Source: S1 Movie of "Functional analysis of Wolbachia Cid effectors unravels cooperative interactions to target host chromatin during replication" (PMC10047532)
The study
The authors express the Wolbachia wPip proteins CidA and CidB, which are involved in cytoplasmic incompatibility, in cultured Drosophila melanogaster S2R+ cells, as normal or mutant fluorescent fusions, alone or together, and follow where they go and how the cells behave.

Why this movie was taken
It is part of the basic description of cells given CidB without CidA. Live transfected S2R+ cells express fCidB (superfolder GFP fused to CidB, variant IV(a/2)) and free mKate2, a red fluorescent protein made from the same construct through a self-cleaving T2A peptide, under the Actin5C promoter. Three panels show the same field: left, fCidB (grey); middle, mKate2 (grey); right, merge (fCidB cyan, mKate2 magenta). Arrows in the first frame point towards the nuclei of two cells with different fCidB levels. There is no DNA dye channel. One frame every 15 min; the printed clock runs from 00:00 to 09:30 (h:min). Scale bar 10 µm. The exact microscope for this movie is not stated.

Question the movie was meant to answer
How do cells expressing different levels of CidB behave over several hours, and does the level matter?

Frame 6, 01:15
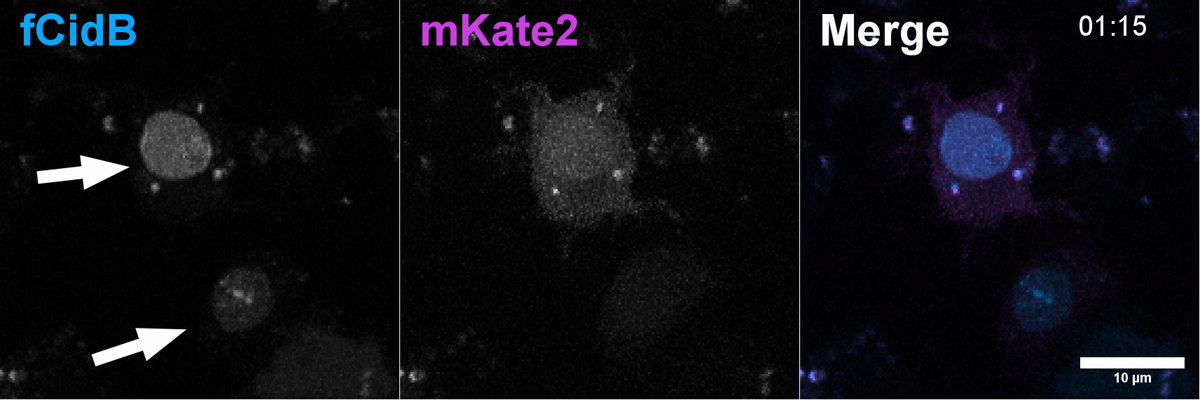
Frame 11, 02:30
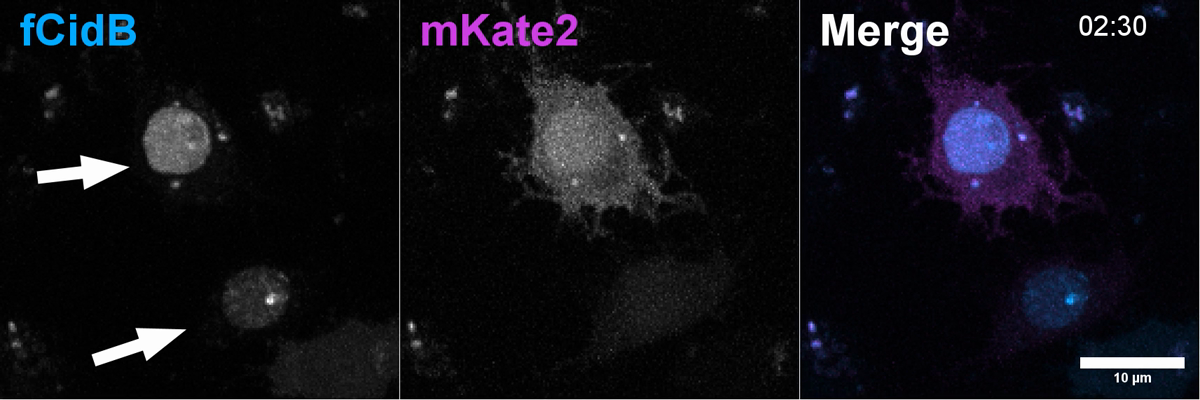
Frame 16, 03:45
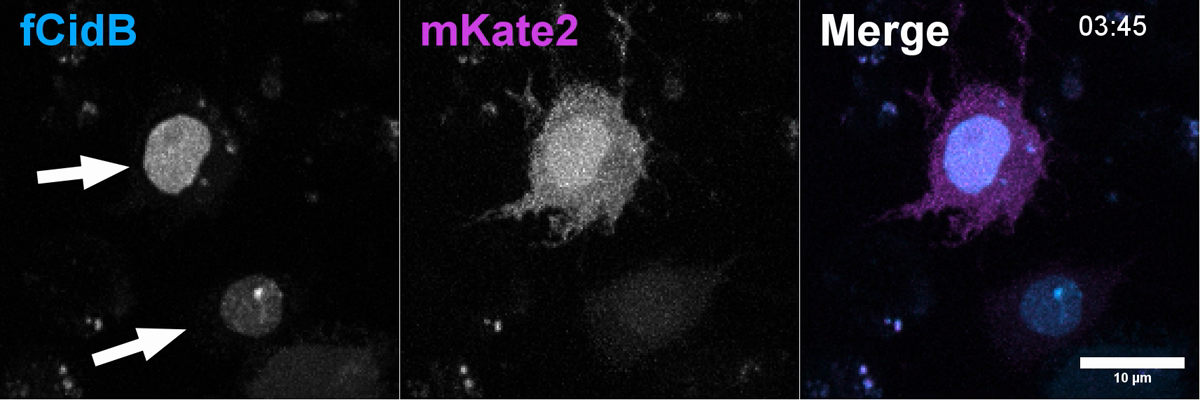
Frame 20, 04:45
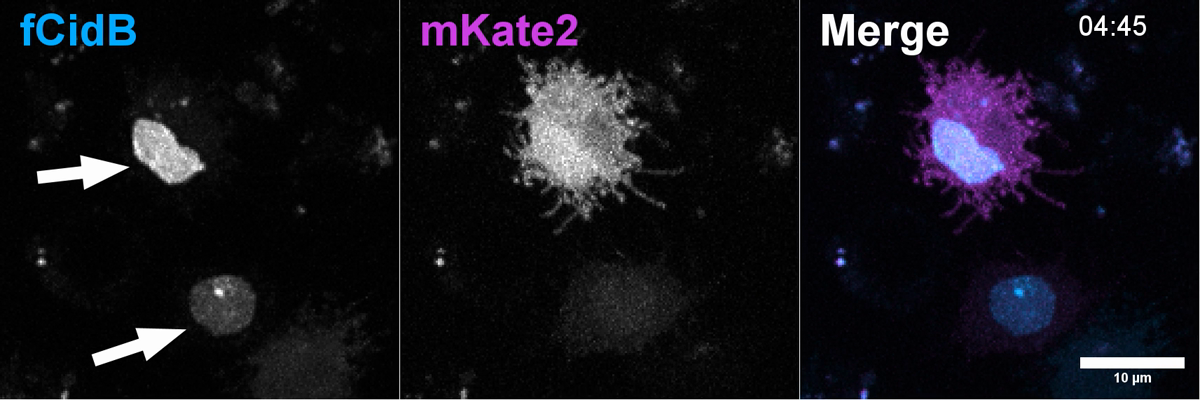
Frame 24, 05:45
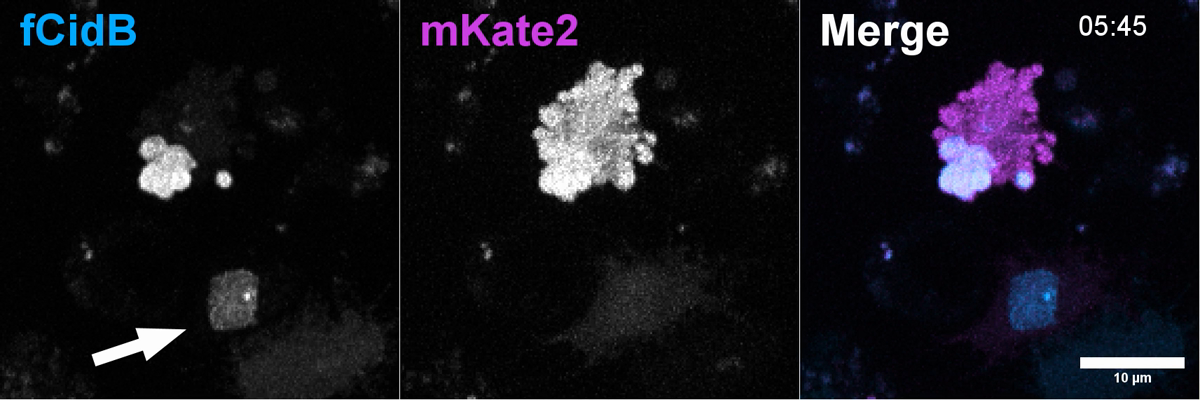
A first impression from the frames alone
One CidB rod persists for over five hours and alternates reversibly between bar and spot. Seen: a bar about 1.5 µm long appears by 00:30, turns between frames, looks like a compact spot at 02:15-02:30, is a bar again at 02:45-03:30, is compact at 03:45, and still alternates to 05:45. mKate2 shows no matching structure and the nuclear pool stays confined, so this is neither an autofluorescent granule nor a metaphase plate. Inference: it is a stable CidB assembly, probably on or beside perinucleolar heterochromatin, that tilts or turns with the nucleus. Real cycles of condensation and extension remain possible. Live behaviour over hours is not available from fixed, Hoechst-stained cells.

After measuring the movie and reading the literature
A lasting bright CidB focus before cell death
In one fly cell making little of the Wolbachia protein CidB, a bright bar-shaped patch is seen inside the nucleus in every frame for almost six hours before the nucleus breaks up; it mostly shortens rather than cycling, and it resembles CidB patches already published beside the nucleolus.

What this movie cannot test comes first. It has one low-expressing cell, one view, no DNA or nucleolar marker and 15-min gaps. It cannot prove that the patch lies on heterochromatin, that it tilts, or that it exchanges protein.

What is seen: a bright nuclear patch of CidB stands above a shuffled-pixel null in 24 of 24 frames, 00:00 to 05:45, about 3-6 times brighter than the nucleoplasm. It starts earlier than the reader said, although the first two frames are dim. At 06:00 the nucleus deforms and the patch is no longer distinct. The red reporter is at chance level there, so it is not a two-channel granule.

The reader's "alternates reversibly" is too strong. The patch mainly shortens, from 1.6-2.6 µm in the first two hours to about 1 µm by four hours (rho -0.74). Two re-extensions of 0.3-0.6 µm interrupt this; the first nearly vanishes with another threshold, and one long value, frame 6, depends on whether two beads are joined. Saturation does not cause the shortening.

A further test went against my first reading. If CidB simply loaded onto a fixed site, patch and nuclear pool should rise together. Relative content instead doubles to frames 11-12 and then falls about fourfold by frame 24, even when clipping is matched. Loss of protein or drift out of the optical plane could both do this.

Is the shape change just turning? Angle and position change, but length is unrelated to peak brightness, and texture matching does not beat its mirror control (4 of 13 pairs). I still rank view change first, without demonstration.

Identity is better supported. The paper reports fCidB around the nucleolus in heterochromatin. Fig 1B shows a bar in a neighbouring nucleus, and S2 Movie has foci in 9 of 9 selected nuclei, elongated in 7, in Hoechst-rich zones. With CidA, small nuclear spots also occur after mitosis but fade, so that contrast is partial.

The paper does not describe the time course of the wild-type focus; the nearest are its notes on mutant 1-943 and Fig 2C. My searches found no other live series, but the zygote foci paper was unavailable.

Verdict: a real focus of a published kind, followed in one cell. Persistence is the small addition; cycling is unsupported, and late compaction or loss is open.

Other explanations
Cause of the shape change (with turning/tilt/plane, about 50%):
1. Real compaction or loss of CidB from the focus before apoptosis, about 35%. For: length falls and relative content falls in frames 13-24, also when clip-matched. Against: one cell; the focus may leave the optical plane; content rises before frame 12.
2. Reversible condensation-extension cycles (reader's option), about 10%. Two small, threshold-dependent swings.
3. Other, including bead separation and nuclear deformation, about 5%.

Identity of the body (with known focus, about 80%):
4. Self-assembled fusion-protein rod or aggregate, about 10%. For: compact, bright, content not proportional to the pool. Against: S2 foci are Hoechst-rich; fCidB 1-737 aggregates are mainly cytoplasmic. No sfGFP-alone live movie to test it.
5. Several successive foci, about 8%. Against: one dominant focus per frame, similar position in frames 9-15 and 16-20. For: the 15-16 jump, strong second maxima in frames 5-6.
6. Autofluorescent granule, <2%: mKate2 rank at chance.
7. Metaphase plate, <1%: nuclear pool stays confined.

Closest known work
Nearest: PMC10047532 (opened), the source. Same: construct, cells, perinucleolar foci including bars, Hoechst overlap. It also describes fCidB 1-943 fading over time to faint perinucleolar foci, and CidA-CidB staying on chromatin over hours (Fig 2C). What is left as new: one wild-type fCidB focus followed for 24 frames without CidA. It also cites its ref 11 for CidB foci with PCNA and RPA in the zygote; not found in open search, so second-hand.
PMC6881146 (opened by keyword): no match for foci, puncta or nucleolus.
PMC12687446 (opened by keyword): review, no match.
PMC13739227 (opened by keyword): Cif localization in S2 and C6/36 cells; passages seen do not describe persistent foci; not read in full.
PMC12006845, PMC5053997 (abstracts only): nuclear actin rods; similar shape, different protein.

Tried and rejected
Proportional loading on the nuclear pool: rejected by the fixed-aperture test and by falling excess/nucleoplasm (rho -0.78). Tilt by length v brightness: no relation. Nuclear rotation by texture: no better than mirror null, 4 of 13 pairs; there was no positive case to validate this test, so it is uninformative. Clipping as the cause of shortening: rejected. Granule bleed-through: rejected. First segmentation failed on most frames; replaced by hand-placed centres, and outlines in frames 3-9 still cut into the nucleus. High expresser: early perinucleolar beads, later a faint rim, peak ratio 2.8 to about 1.4, some frames contaminated by granules; 1 cell, no claim on level. Bright CidB-only bars outside cells in S3 Movie frames 56 and 70 appear in single viewed frames and are not nuclear rods. No repeated frames.

